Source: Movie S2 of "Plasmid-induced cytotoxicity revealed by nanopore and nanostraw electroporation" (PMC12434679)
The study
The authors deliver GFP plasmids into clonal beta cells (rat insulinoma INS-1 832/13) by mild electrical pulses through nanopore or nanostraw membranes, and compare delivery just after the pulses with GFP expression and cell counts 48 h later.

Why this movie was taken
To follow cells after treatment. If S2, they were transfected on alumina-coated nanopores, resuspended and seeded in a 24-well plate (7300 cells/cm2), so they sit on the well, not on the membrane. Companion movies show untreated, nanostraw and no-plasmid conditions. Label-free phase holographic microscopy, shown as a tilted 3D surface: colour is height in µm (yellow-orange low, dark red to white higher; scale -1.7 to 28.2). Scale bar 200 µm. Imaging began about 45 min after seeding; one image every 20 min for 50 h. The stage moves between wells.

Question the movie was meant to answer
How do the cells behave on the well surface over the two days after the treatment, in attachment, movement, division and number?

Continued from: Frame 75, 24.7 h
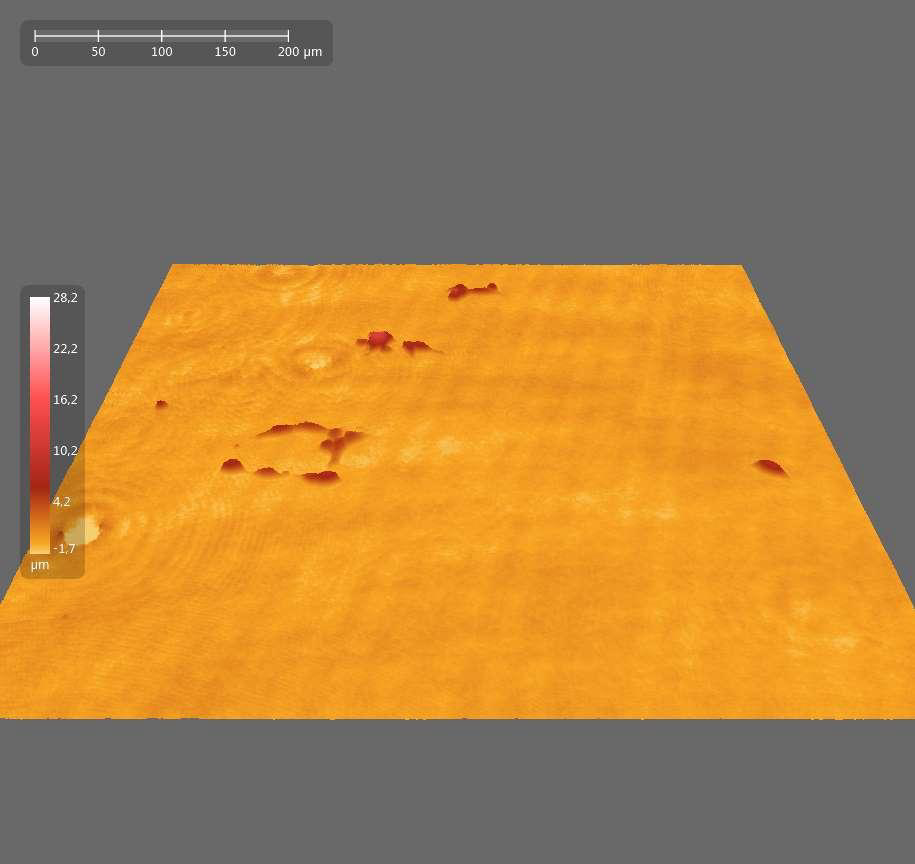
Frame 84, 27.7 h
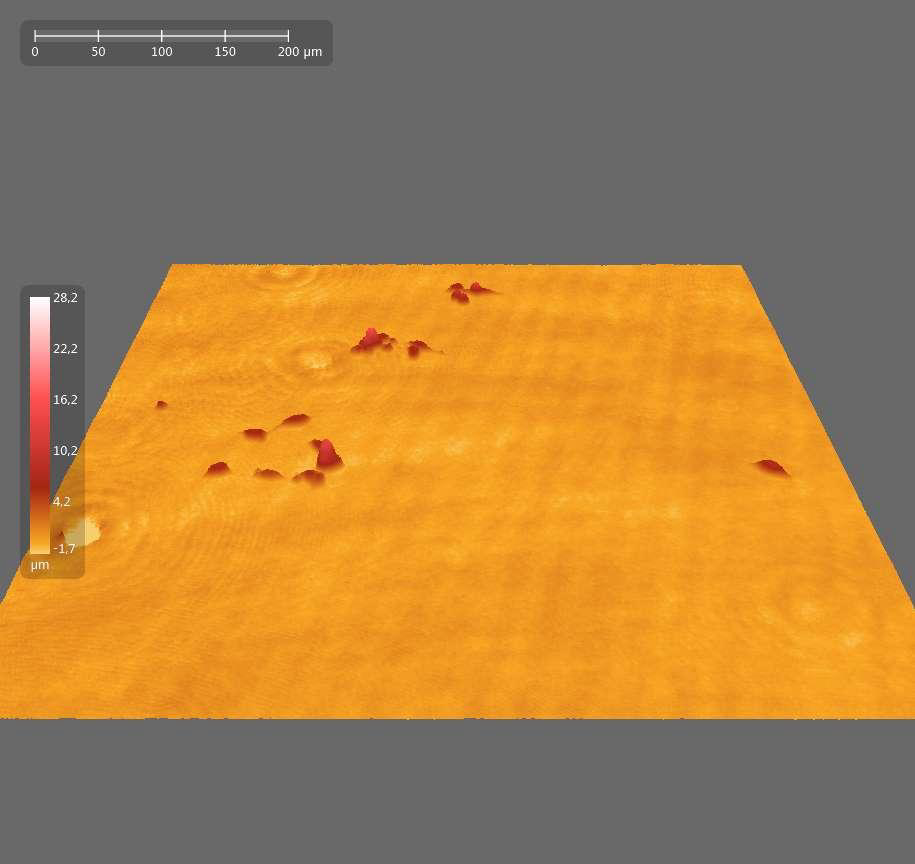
The attached cells first separate, then some re-aggregate, so cadherin cohesion can still overcome their grip on the plastic. By 25.3 h the rear strand resolves into two domes, and by 26.7 h a thin trace lies between them. Myosin-driven recoil of two cells lying end to end is likeliest. No rounding precedes it, but with 20-min sampling a division cannot be excluded. The front cell that had elongated likewise shows two touching lobes at 25.3 h, with the same ambiguity.

The branched "cell" I described was probably several cells: it breaks into about four small domes at 26.0 h. One stands apart at 26.3–27.0 h, then the others and probably that one gather into a mound that peaks above 10 µm by 27.7 h. Convergence before the rise favours stacking over mitotic rounding.

The far-edge bridge shortens and three lobes cluster, weakening the late-cytokinesis reading. The outermost front cell, domed since 22 h, lowers and tapers as it moves outward. Brief single bodies still come and go until 27.0 h, so some remain unattached.

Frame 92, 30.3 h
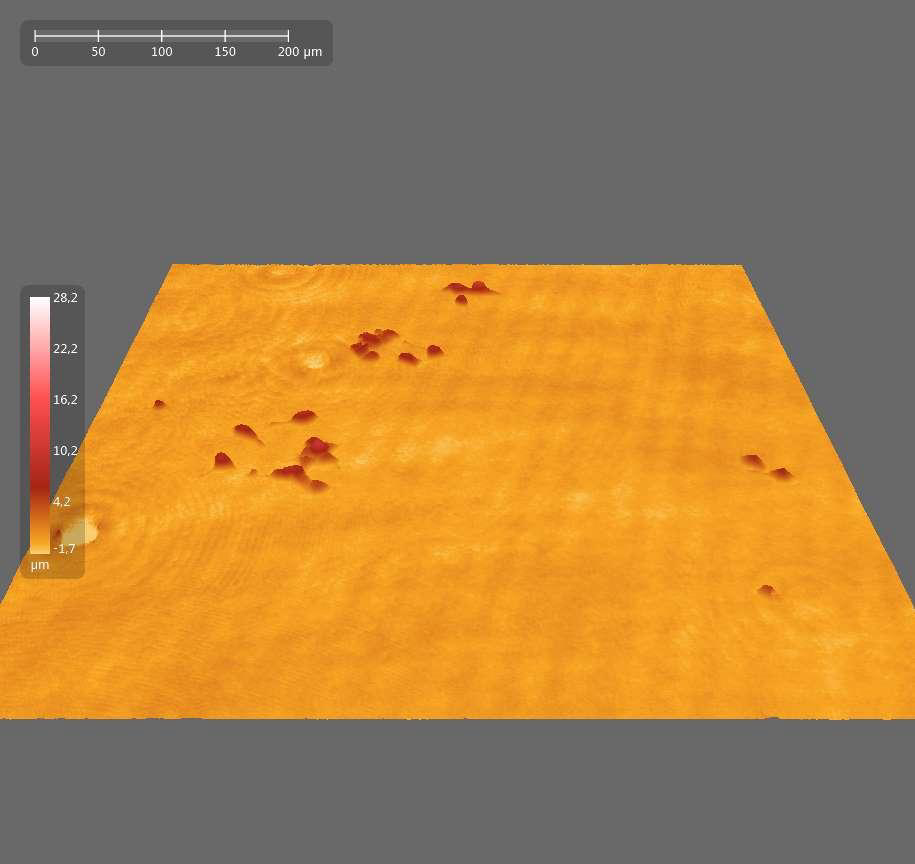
The system now gives its clearest sign of division, with the rounding step caught. The lone cell near the side edge, low and tapered at 28.0 h, draws in both ends and stands as a compact dome at 28.3 h, then shows two small, similar lobes at 28.7 h. These stay close, share one outline at 29.0 h, stretch apart on a thin bridge by 29.7–30.0 h and stand separate, a little over 20 µm apart, at 30.3 h. Mitotic rounding, cytokinesis and daughters respreading and crawling apart fit this order and pace; with no neighbour to unstack from, the remaining alternative, capture of a floating cell during a chance contraction, is weak.

In the front groups, the steep mound becomes two touching domes by 28.0 h, so my preference for stacking over mitosis is weaker. It then reaches forward, briefly joins the front cells and retracts, ending lower with pointed processes. A flat front cell meanwhile pulls in toward its neighbours, leaving a small remnant.

In the group behind, the long-lived peak sinks and resolves into low domes by 30.3 h, supporting stacked cells regaining the plastic; its neighbouring pair separates. Brief single bodies at 30.0 and 30.3 h are probably still afloat.

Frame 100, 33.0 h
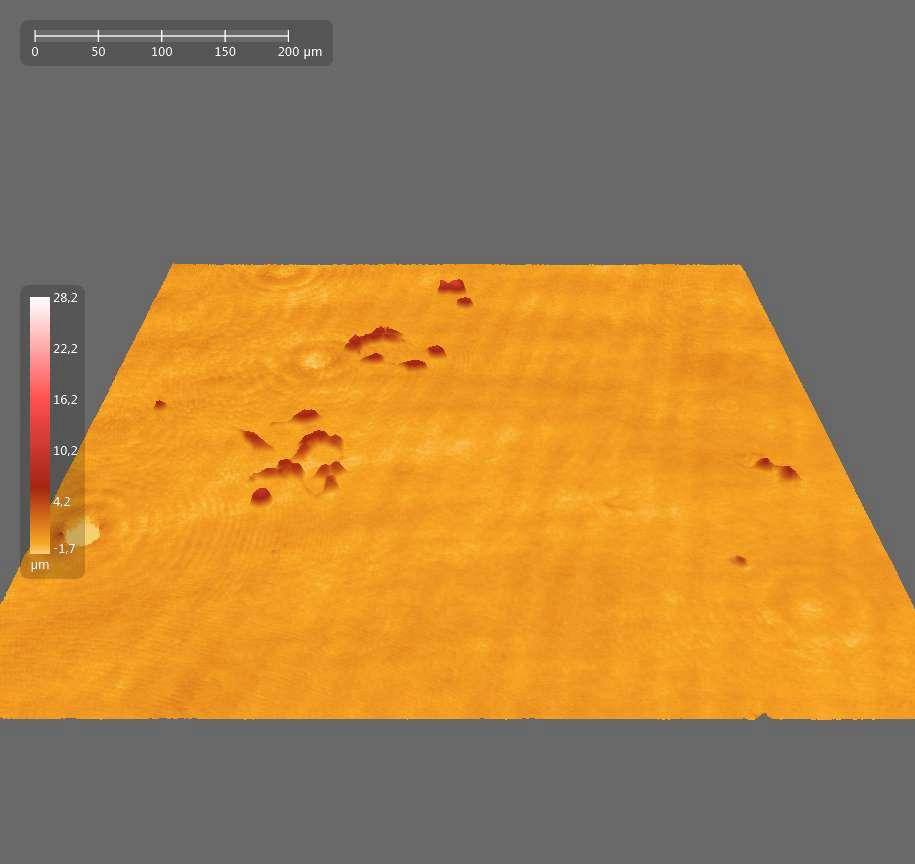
The attached cells are mostly rebuilding contacts while spread, so cohesion now makes chains and arches on the plastic rather than mounds. The tall peak in the front groups sinks between 31.3 and 32.7 h into a low arch. Beside it a small dome emerges at 31.7 h and meets the front cell by 32.7 h, and a thin process then runs from there toward the neighbouring strand. The domes in the group behind likewise line up into a chain.

One outer front cell does the opposite. It rounds up by 31.7 h, stays compact for about an hour, then appears roughly 50 µm away within 20 min, too far for ordinary crawling. It has probably lost most of its grip, through mitotic rounding or detachment before death; two daughters would decide it.

The far-edge cells pull in their tapered ends by 30.7 h and stand taller, probably by contraction. The side-edge pair stays anchored, consistent with viable daughters. Brief drifting bodies still appear.

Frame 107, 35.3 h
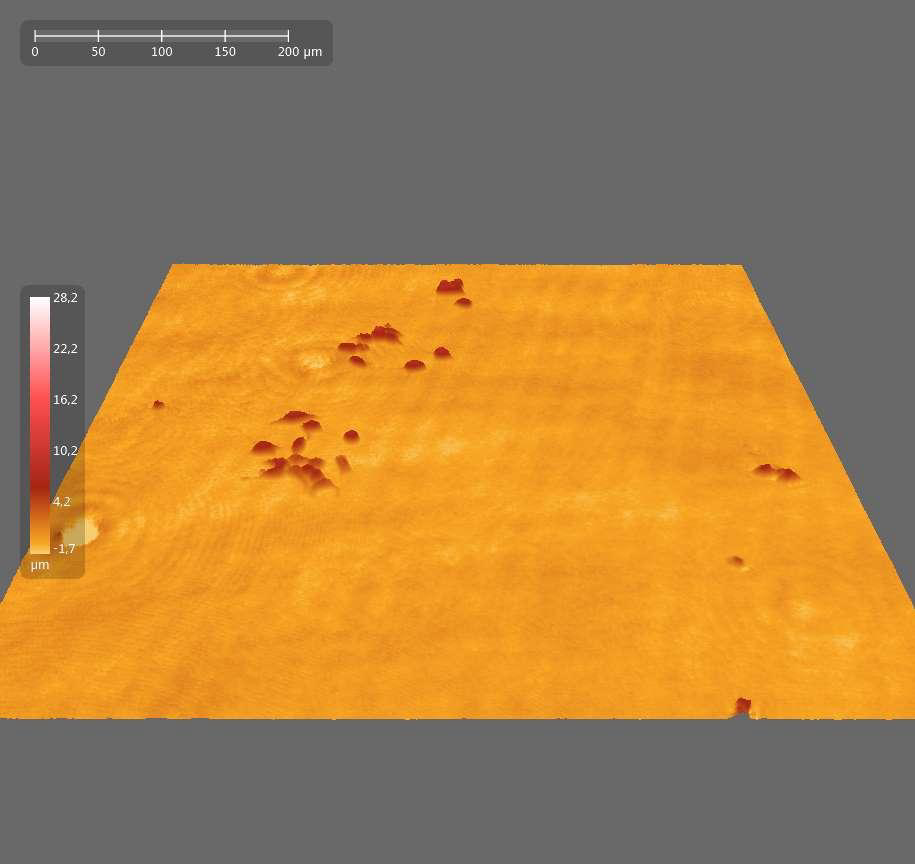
The rounded cell that lost its grip seems to be alive, because it re-attaches and spreads. At 33.3 h it is gone from its place beside the chain, and a two-lobed body stands about 45 µm away, against a tapered front cell that was already there. Two touching domes follow at 33.7–34.0 h; one meets the chain by 34.0 h, and the two sink by 34.7 h into a low mass with a tapered edge. The two lobes raise the question of division, but the resident cell and the arrival account for both domes, and the bodies in that corner do not increase from 33.0 to 34.0 h. Detachment followed by renewed integrin grip is therefore sufficient, and mitosis is only possible.

The neighbouring arch did not last. It beads into domes, then parts by 35.0–35.3 h into individual cells, one compact and well apart, so contraction or crawling again exceeds cadherin cohesion. The group behind also loosens on one side, while the rearmost front cell flattens with two tapered ends.

The side-edge pair stays anchored and draws together. A cell gradually enters over the near edge, probably crawling, so the local count can rise without division. A small, low body in the open area has held its place from 33.0 h; it is attached, but may be debris.

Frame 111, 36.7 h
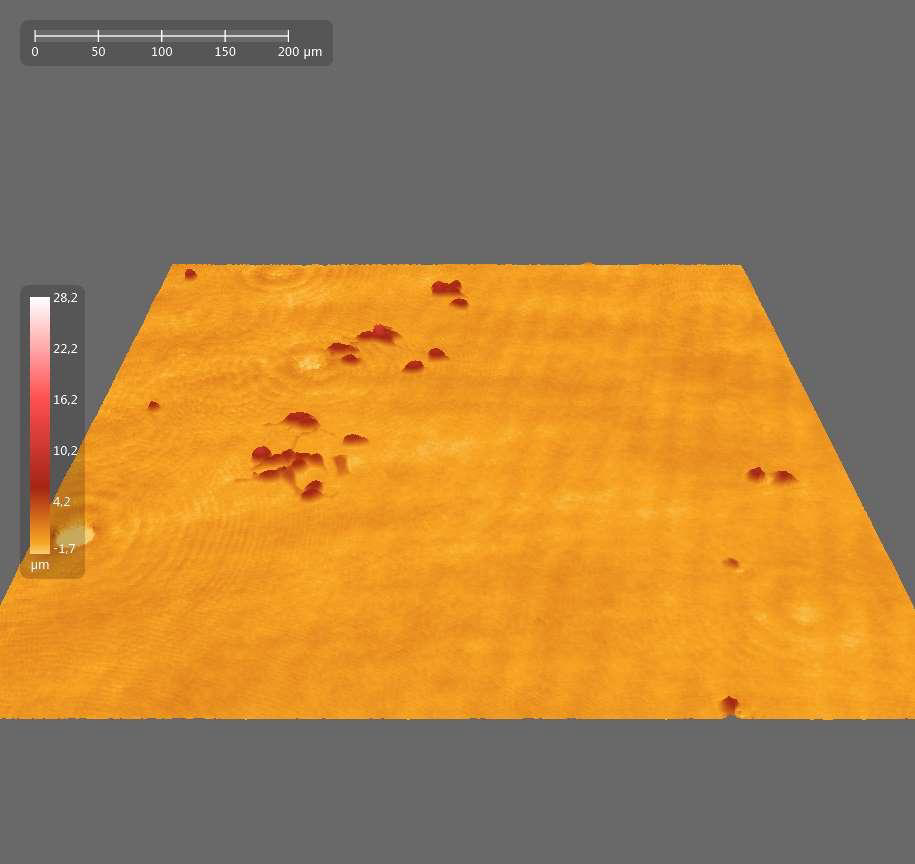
The attached front cells are rebuilding a connected network while spread, so the separation at 35.0–35.3 h was another reversible swing. Long processes reach between neighbours at 35.7 h, and by 36.0–36.3 h most cells form a chain around open gaps, consistent with actin protrusion followed by cadherin contact. Behind it, a low cell and its domed neighbour merge into one mound by 36.0 h, with tapered ends; a thin strand toward the network is probably a process or retraction fibre. The compact cell that stood apart flattens and tapers by 36.7 h, so it was alive and respreading.

Two cells do the opposite: the nearest front cell draws up into a steep, two-lobed body, and one at the network's side becomes a tall dome at 36.7 h. Mitotic rounding is possible, as is contraction or stacking. The group behind also regains a peak above 10 µm.

The side-edge pair separates again but stays anchored. A body newly seen in the far corner holds from 36.0 h, so it has probably attached or crawled in.

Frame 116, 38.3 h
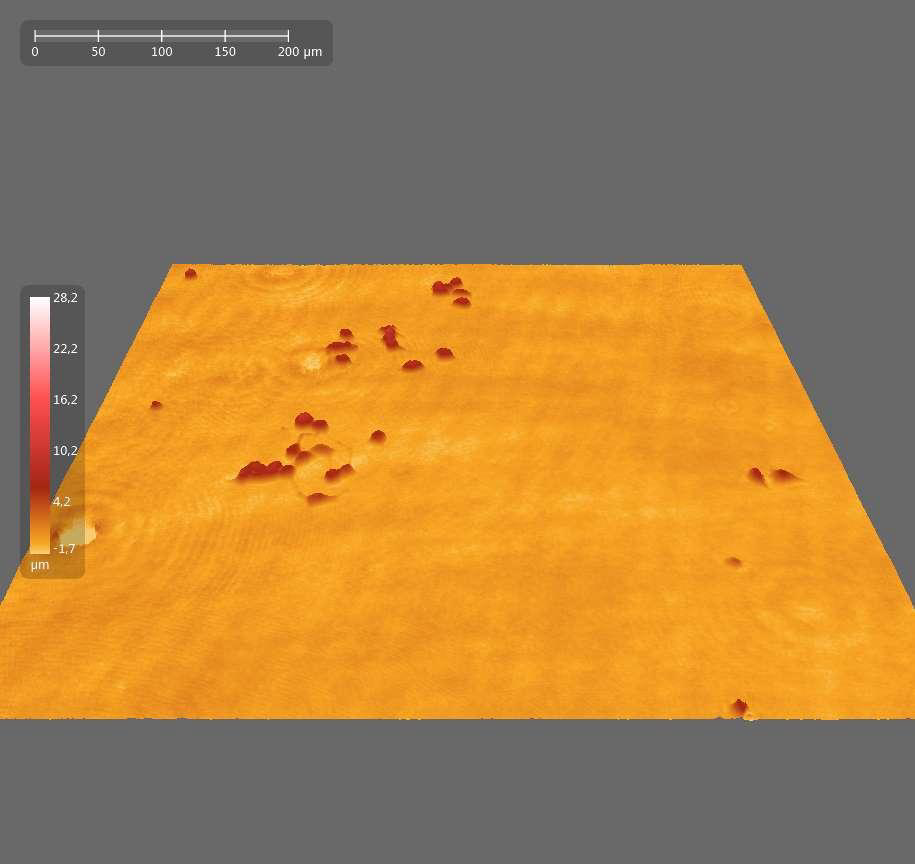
The connected front network comes apart again as its cells contract and crawl away from one another, so it lasted little more than an hour. The tall dome at its side joins a low neighbour by 37.0–37.3 h, then lowers from 37.7 h into a row of about three or four lobes that reaches outward on a tapered end. This weakens mitotic rounding for that dome and suggests stacked cells regaining the plastic. The chain behind it beads into separate low domes, with thin arcs around the gap that are probably retraction fibres, though phase halos may contribute.

The nearest two-lobed body separates by 37.7 h. One half flattens and tapers, while the other moves inward and meets a neighbour by 38.0 h. Rounding followed by splitting and respreading fits division, but two adjoining cells parting remains possible.

The merged mound behind reopens into two domes. The group farther back splits by 38.0 h: one cell stays near the low cells beside it, while the taller rest draws out toward the neighbouring pair without yet reaching it. At the far edge, a flat cell slips out from beneath a two-lobed body from 37.7 h. All three changes are probably unstacking or loosening, so more countable bodies do not establish proliferation. The side-edge pair remains anchored.

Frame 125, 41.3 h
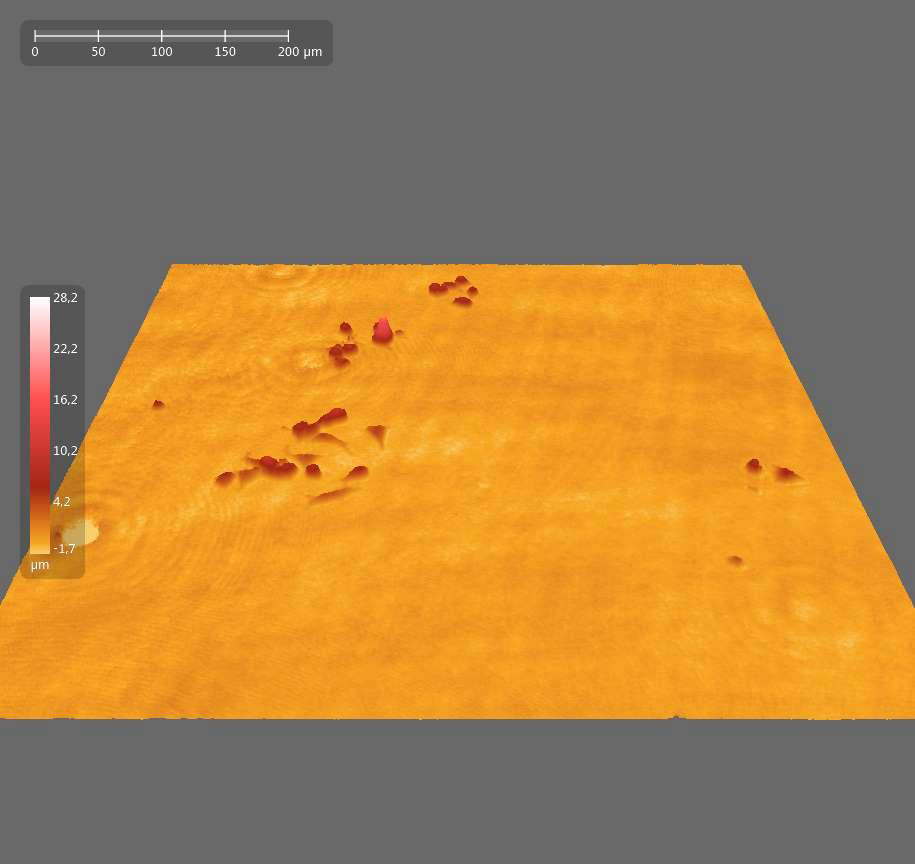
Cohesion wins in the group behind while the front cells spread, so the two behaviours run side by side. The neighbouring pair closes up by 39.3 h, is one steep body by 40.0 h, and joins the group by 40.3 h. The aggregate then narrows into a peak above about 15 µm by 41.3 h. Two cells meeting first makes stacking under cadherin adhesion and cortical tension likelier than mitotic rounding. The last step covers roughly 20 µm or more in 20 min, fast for crawling, so the pair was probably loosely gripped and pulled in by contact.

At the front, the compact cell tapers into a low wedge from 39.3 h, the nearest cell flattens into a spindle, and an outer cell leaves the row by 40.0 h. The two rear domes fuse into a mound, then stretch out again.

The near-edge cell vanishes after 40.0 h and the far-corner body after 40.7 h, through exit or detachment; neither shows death. The side-edge pair holds, and no division is clear.

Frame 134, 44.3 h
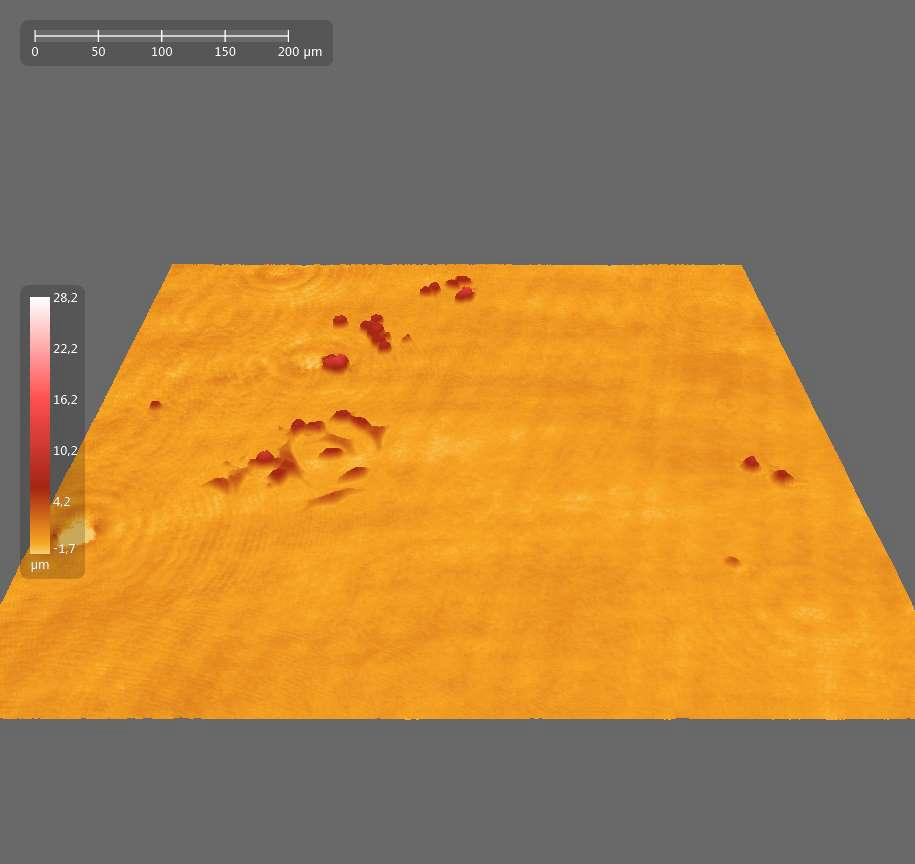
Cohesion and spreading trade places within hours, so the tall peak behind was only a brief phase of stacking. It sinks from 42.0 h and by 44.3 h has opened into a row of about five domes, as expected if piled cells regain the plastic. The three lobes beside it do the reverse, gathering between 43.3 and 44.0 h into one mound near 10 µm high; because separate bodies converge, cadherin-driven stacking fits better than mitotic rounding.

At the front, a small dome joins the central mound by 42.0 h. The mound peaks, then opens from 44.0 h into domes and a branched cell whose processes help build a ring-like network. A cell, possibly the same dome, leaves toward the ring's centre at a rate plausible for crawling.

At the far edge, an outer body is compact at 42.7–43.3 h, then two similar lobes by 44.0 h. This is a plausible division, but earlier lobes there mean two cells could have briefly fused outlines. The side-edge pair stays anchored.

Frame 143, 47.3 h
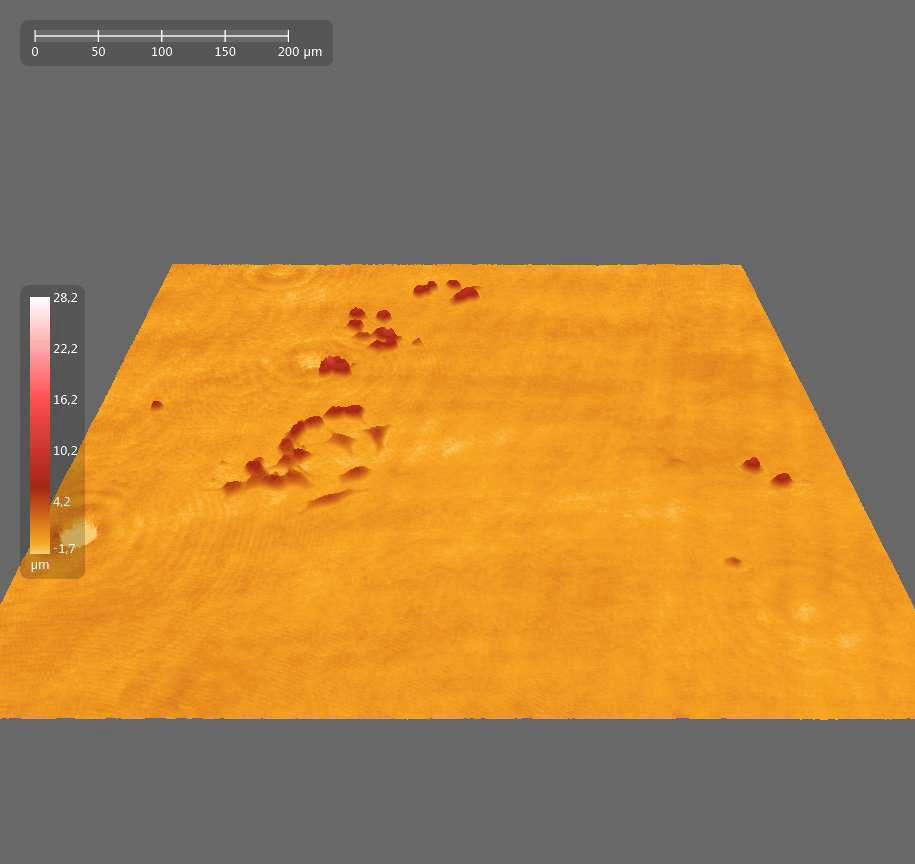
The front cells remodel their ring, opening it on one side while building a denser chain on the other. The small dome inside holds its place until 46.3 h, then by 46.7 h moves about 15–20 µm toward the rim and sits among its cells by 47.3 h. After two quiet hours, so quick a step suggests that a new contact pulled it in, rather than slow crawling. The two cells at the chain's outer end part from it at 45.3 h but rejoin by 46.0 h, while the branched cell on the opposite side loses its link to the rear rim.

Behind, the mound peaks near 15 µm at 44.7 h, then sinks into a broad, lobed body, as expected if a stacked cell regains the plastic. The group farther back compacts slightly, then opens into about six domes. Its number was similar before, so unstacking explains this without division.

The side-edge pair stays anchored, and no new division is clear.

